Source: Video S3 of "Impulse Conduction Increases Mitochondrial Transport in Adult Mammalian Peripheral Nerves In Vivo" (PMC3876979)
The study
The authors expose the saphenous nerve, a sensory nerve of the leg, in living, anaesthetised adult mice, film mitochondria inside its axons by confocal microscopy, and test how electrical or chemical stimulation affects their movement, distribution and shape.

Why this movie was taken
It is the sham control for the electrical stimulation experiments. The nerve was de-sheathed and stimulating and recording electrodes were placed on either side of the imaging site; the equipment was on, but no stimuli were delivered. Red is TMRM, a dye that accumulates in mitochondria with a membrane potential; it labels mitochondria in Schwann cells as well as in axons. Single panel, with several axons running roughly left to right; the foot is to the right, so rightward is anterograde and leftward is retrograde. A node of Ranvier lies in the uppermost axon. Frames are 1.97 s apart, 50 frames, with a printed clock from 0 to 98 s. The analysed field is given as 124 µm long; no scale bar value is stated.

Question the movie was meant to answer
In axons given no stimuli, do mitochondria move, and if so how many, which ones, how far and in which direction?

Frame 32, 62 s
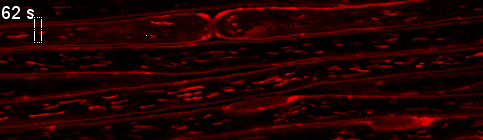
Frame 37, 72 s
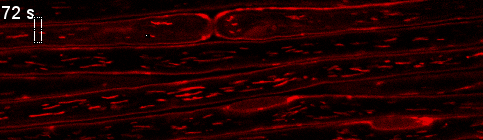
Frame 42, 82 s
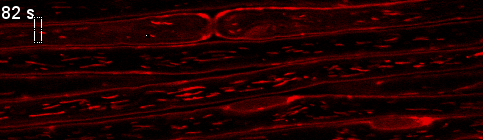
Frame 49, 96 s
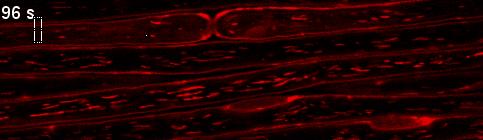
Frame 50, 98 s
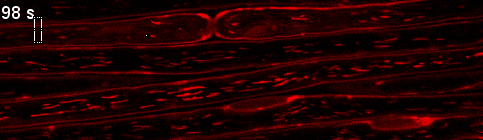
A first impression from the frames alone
A long docked mitochondrion loses TMRM over several seconds and stays dark, with no stimulus. Seen: the rod is evenly bright at 70 s, slightly uneven at 72-74 s, clearly dimmer at 78 s and a faint trace on the same line from 80 s. It has not recovered by 98 s. The decline is more graded than note 7 implied. It neither moves nor visibly broadens, and the short mitochondria just footward stay bright until at least 88 s. Known: TMRM leaves a mitochondrion that loses membrane potential. Inference: this is sustained depolarisation of one long organelle, unlike the flickers that relight elsewhere. It matters because the long docked rods are the pool assumed to be stable in this control.

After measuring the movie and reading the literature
One resting nerve mitochondrion suddenly dumps its dye
In an unstimulated mouse nerve fibre, one long stationary mitochondrion lost most of its voltage-dependent dye within about 4 seconds while a brief glow filled the fibre around it, showing that this one organelle discharged rather than moved or slipped out of focus; it was still dark when filming stopped 18 seconds later.

What cannot be tested comes first. The movie has no potential-independent label, z-stack, low-light control or filming past 98 s. Cause and permanence are therefore open.

The first reader saw a long stationary mitochondrion go dark and inferred sustained depolarisation. For this one rod, 1 of 57 scored objects, the pixels support both. Its background-corrected signal is steady within noise until 76 s, then 59% at 78 s, 24% at 80 s and about 16% at the end. All four quarters fall together. It is a step, not the decline from 72 s that the reader described.

Dimming alone could be loss of focus. The better evidence is in the axoplasm: in the frame when the rod is part-way down, the fluid around it brightens by nearly twelve standard deviations after detrending. The glow spans the axon, stops at the myelin and has mostly gone two seconds later. It is the largest rise in 2,166 object-frame tests. Drift is under a quarter pixel, and myelin and neighbours are steady. I read this as the rod's own dye escaping. The summed signal briefly exceeds its earlier value, which could be unquenching, but a control box with moving mitochondria wandered nearly as far, and the glow reaches the image edge, so another source could contribute.

One result limits the claim. A second lasting loss occurs in the same axon near the node: half of a rod drops from 188 to 75 in one frame at 84 s and stays down, while its other half stays bright. It has no clear puff. So 2 of 57 objects darken lastingly, and only 1 carries the proof. The pool of docked mitochondria is not shown to be unstable in general. Across the five other movies there is no clean repeat and one probable one, a blob in the naive nerve; crowding makes absence elsewhere weak.

The paper does not report the event. I viewed all nine figures and the Video S3 legend. Potential was measured only in moving mitochondria, and spacing used only mitochondria present in first, middle and last frames.

The nearest work I opened showed TMRM leaving mitochondria with a matching cytosolic rise in cultured neurons. Light-driven flickering is known in myotubes, permanent openings under photon stress in heart cells, and laser-depolarised mitochondria in this nerve. What is left is one filmed discharge in a resting axon in vivo, at least 18 s long. Micromolar TMRM under repeated scanning makes photodamage my leading guess, untested here.

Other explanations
1) Focus slip of the rod: 0.05. Against: axon-wide glow in the transition frame, neighbours and myelin steady, simultaneous loss, ghost in place. For: no z-stack; the second loss lacks a clear puff. 2) A second, off-field or out-of-plane source made the glow and the rod coincidentally dimmed: 0.03. The glow touches the left edge, but below the rod it is strongest at x 12-24, by the rod's middle. 3) Photobleaching: under 0.01; steady before and after, single organelle, and it would not brighten the surroundings. 4) Transport or dispersal by fission: 0.01; no displaced rod or fragments. 5) Whole-axon depolarisation: under 0.02; the adjacent short mitochondria and the nodal rod are still bright at 80 s. 6) Codec or display artefact: under 0.01. Not a rival but unresolved: a long flicker whose recovery fell after the film, about 0.3.

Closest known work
Nearest, opened in passages: PMC3587568. Cultured rat hippocampal neurons: spontaneous TMRM fluctuations of single mitochondria, and FCCP-evoked mitochondrial loss with simultaneous rise in adjacent cytosol and in whole-cell signal, ascribed partly to unquenching. Same signature; differs in culture and in a drug for the release.
Opened: PMC6160719, same nerve, dye and frame interval; laser or inflammation leaves stationary CFP-positive, TMRM-negative axonal mitochondria, shown as end states. PMC4244163, light-induced TMRM flickering in myotubes, explicitly reversible, states the out-of-focus concern. PMC9146742, a model of photon-stress transient and permanent openings in cardiac myocytes. PMC4802380, redox and pH events in intercostal axons, other sensors.
Abstract only, not opened: PMC8278022, spontaneous transient depolarisation of individual mitochondria widely observed.
Left as new: one filmed, apparently all-at-once discharge with its dye puff in a resting adult sensory axon in vivo, lasting at least 18 s. Not found in my 10 or fewer searches of open papers, which is not proof of absence.

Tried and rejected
Spread from one end: not resolved. Decline from 72 s: within noise. Drift, bleaching, duplicate frames: rejected. General search for diffuse brightening: dominated by movement and arrows, uninformative. Of 10 candidate losses in the sham movie by the first detector, 1 (this rod) had a confined glow; frame 28 (y 16, x 385) had a ring rise of 5-8 levels over several frames amid moving neighbours, frame 43 (y 23, x 167) 3-5 levels, the others listed little. Summed-signal surplus as proof of unquenching: weakened by a control box with similar excursions. Timing within the scan: dropped as speculative.

